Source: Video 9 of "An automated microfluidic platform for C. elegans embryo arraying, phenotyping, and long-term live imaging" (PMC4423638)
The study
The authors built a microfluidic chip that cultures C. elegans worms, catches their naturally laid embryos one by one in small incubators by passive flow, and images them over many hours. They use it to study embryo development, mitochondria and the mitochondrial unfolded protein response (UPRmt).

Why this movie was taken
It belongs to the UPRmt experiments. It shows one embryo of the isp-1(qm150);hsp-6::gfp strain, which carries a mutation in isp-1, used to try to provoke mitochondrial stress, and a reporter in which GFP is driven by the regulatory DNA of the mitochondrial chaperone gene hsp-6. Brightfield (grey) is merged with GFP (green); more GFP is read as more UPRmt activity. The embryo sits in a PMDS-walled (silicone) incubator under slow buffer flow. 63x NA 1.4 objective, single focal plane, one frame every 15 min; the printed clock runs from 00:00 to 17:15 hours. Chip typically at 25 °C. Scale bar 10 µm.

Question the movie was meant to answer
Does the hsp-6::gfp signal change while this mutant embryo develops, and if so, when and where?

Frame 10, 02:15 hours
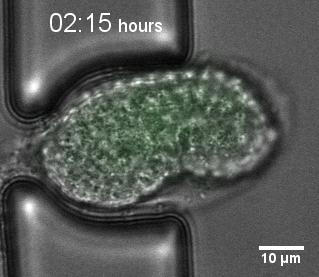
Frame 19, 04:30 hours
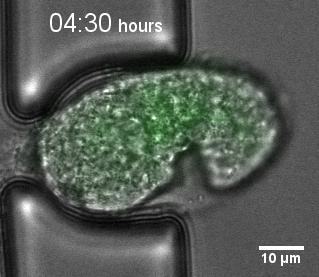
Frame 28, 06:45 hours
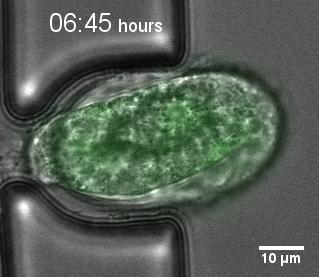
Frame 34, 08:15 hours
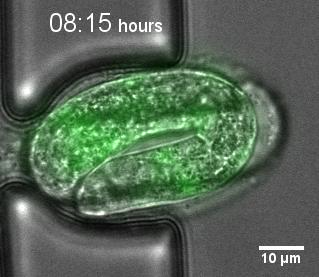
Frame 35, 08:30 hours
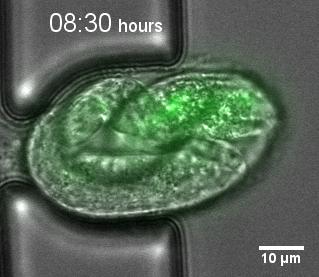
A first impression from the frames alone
Reporter climbs at a nearly constant proportional rate to hatching, with no plateau. Seen: the summed display signal is flat to about 01:15, then doubles roughly every 2.5 to 3 hours and is still rising at 13:15, with no separate switch-on. Known: a constant promoter making long-lived GFP in cells that hardly divide should give a roughly linear rise. Inference: hsp-6 regulatory activity itself probably keeps increasing, either as gut cells build more mitochondria carrying the defective complex III or because induced chaperones do not relieve the stress before hatching. Display saturation late on would hide growth rather than create it, but a nonlinear display could distort the curve.

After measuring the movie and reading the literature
Stress reporter rise accelerates, then becomes linear
In the one mutant worm embryo filmed, the green stress signal speeds up through mid-development and then rises at about a steady absolute rate until hatching; the apparent constant doubling depends on where the movie's black level was set, and the authors already plotted the accelerating rise.

This embryo carries a defective complex III subunit and a GFP reporter for the mitochondrial stress chaperone hsp-6. The first reader saw the reporter double every 2.5 to 3 hours to hatching and inferred that hsp-6 regulatory activity keeps climbing. Only one isp-1 embryo was filmed, and tests of cause (atfs-1 loss, transcript counts, GFP turnover, mitochondrial mass) cannot be run here.

The rise is real. The green layer is flat to about 01:15, then climbs 19-fold in display units by 13:15 with no sudden switch. As displayed, doubling takes 2.4 to 3.0 h until about 11.5 h, then about 4 h. A simulated exponential clipped like the movie would still have read 0.227/h after correction; the embryo reads 0.175/h. Slowing is therefore likely, although a noisy halo proxy kept growing.

The constant doubling cannot be taken as a property of the embryo. It depends on the true zero, and the green layer has a floor. Removing the first-hour level makes doubling lengthen from 0.6 to 3.7 h; adding the offset that matches the paper's 4.5-fold end point makes it shorten from 12 to 3.3 h, then lengthen to 5 h. Absolute gain rises from 58k/h to about 700k/h by 9 h, then shows no further increase (curvature -6 +/- 10). A core region always above the floor agrees on acceleration and on no late speeding-up, but its middle steps are noisy.

Steady gain of a stable protein needs no further rise in promoter activity. The reader's premise also has a gap: a constant promoter gives a linear rise only after its mRNA reaches steady state; before that the rise is quadratic (established kinetics), and such a model fits as well as an exponential. A second step near 6.7 h fits better, so a mid-embryo increase is plausible; continued increase to hatching is not shown.

Controls fit isp-1 dependence: hsp-6::gfp alone does not rise steadily in Video 10 and is nearly flat in Fig 5d, n=17. Acceleration is not unique to stress reporters: muscle mito-GFP also accelerates and then runs linearly, while gut mito-GFP is flat until late.

The paper already plots the rise in Fig 5e, n=7, 4- to 5-fold, accelerating and easing at the end, with channel background subtracted. A later chip study states that hsp-6::gfp increases progressively through embryo development. What is left is a possible stepwise rate in one embryo, when movement and focus also change. Interest is low.

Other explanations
1. Constant promoter with build-up of stable mRNA and GFP gives a quadratic, not linear, rise (established kinetics). Its fit (rms 107) matches a free exponential (105-115), so curvature alone does not prove rising promoter activity. Against: rate near 100-125k/h for hours, then about tripling near 6.3 h, although posture also changes then. About 25%.
2. Promoter activity climbing to hatching (reader's view). For: clipping hides late growth; halo still rises. Against: no late speeding-up in whole frame or core; clip simulation; Fig 5g bars gain only about 8% in the last hour. About 15%.
3. Optical or display artefact. For the rise itself under 5% (n=7 quantification in Fig 5e, flat control). For the 'constant proportional' description about 80%.
4. Generic late increase of any reporter. For: Pmyo-3::mito::gfp accelerates, then 2,960-3,015k/h. Against: Pges-1 gut reporter and hsp-6::gfp alone stay flat until late. About 10%.
Defective mitochondrial mass, or chaperones failing to relieve stress: untested.

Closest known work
Nearest: PMC4423638 (source, opened): same strain, experiment and accelerating rise; its scale is 4.5-fold against 19-fold in display units. PMC6917781 (opened): hsp-6::gfp embryos of doxycycline-treated mothers; UPRmt expression 'progressively increased over time' through embryo development; drug rather than isp-1, no rate analysis in the text read. PMC10074172 (opened): GFP production and turnover in uterine cells; shows turnover may differ between cells. PMC6778082 opened, no mention of hsp-6 or UPR. PMC8433184 seen only in search. Left as new: only the near-constant late absolute rate and possible mid-embryo steps, in one embryo.

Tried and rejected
Low-grey-pixel and median signals against clipping: same curve as the sum, and both flatten after 12 h. Clip replacement: late rates barely change. Logistic fits about as well as two-step (57 vs 55), so model choice is not decisive. On log-scaled residuals with the measured baseline, an exponential (0.115), quadratic (0.117) and power law (0.103) could not be separated, and a raw exponential without baseline did well (0.056), which is the reader's line. Core-only three-piece fit is poor (rms 59 of smaller signal). Video 7's two exposures as a linearity test: the 85/15 ms ratio wanders from 1.8 to 5.6, so summed display values are offset- and saturation-dependent. Fig 5e could only be read by eye.

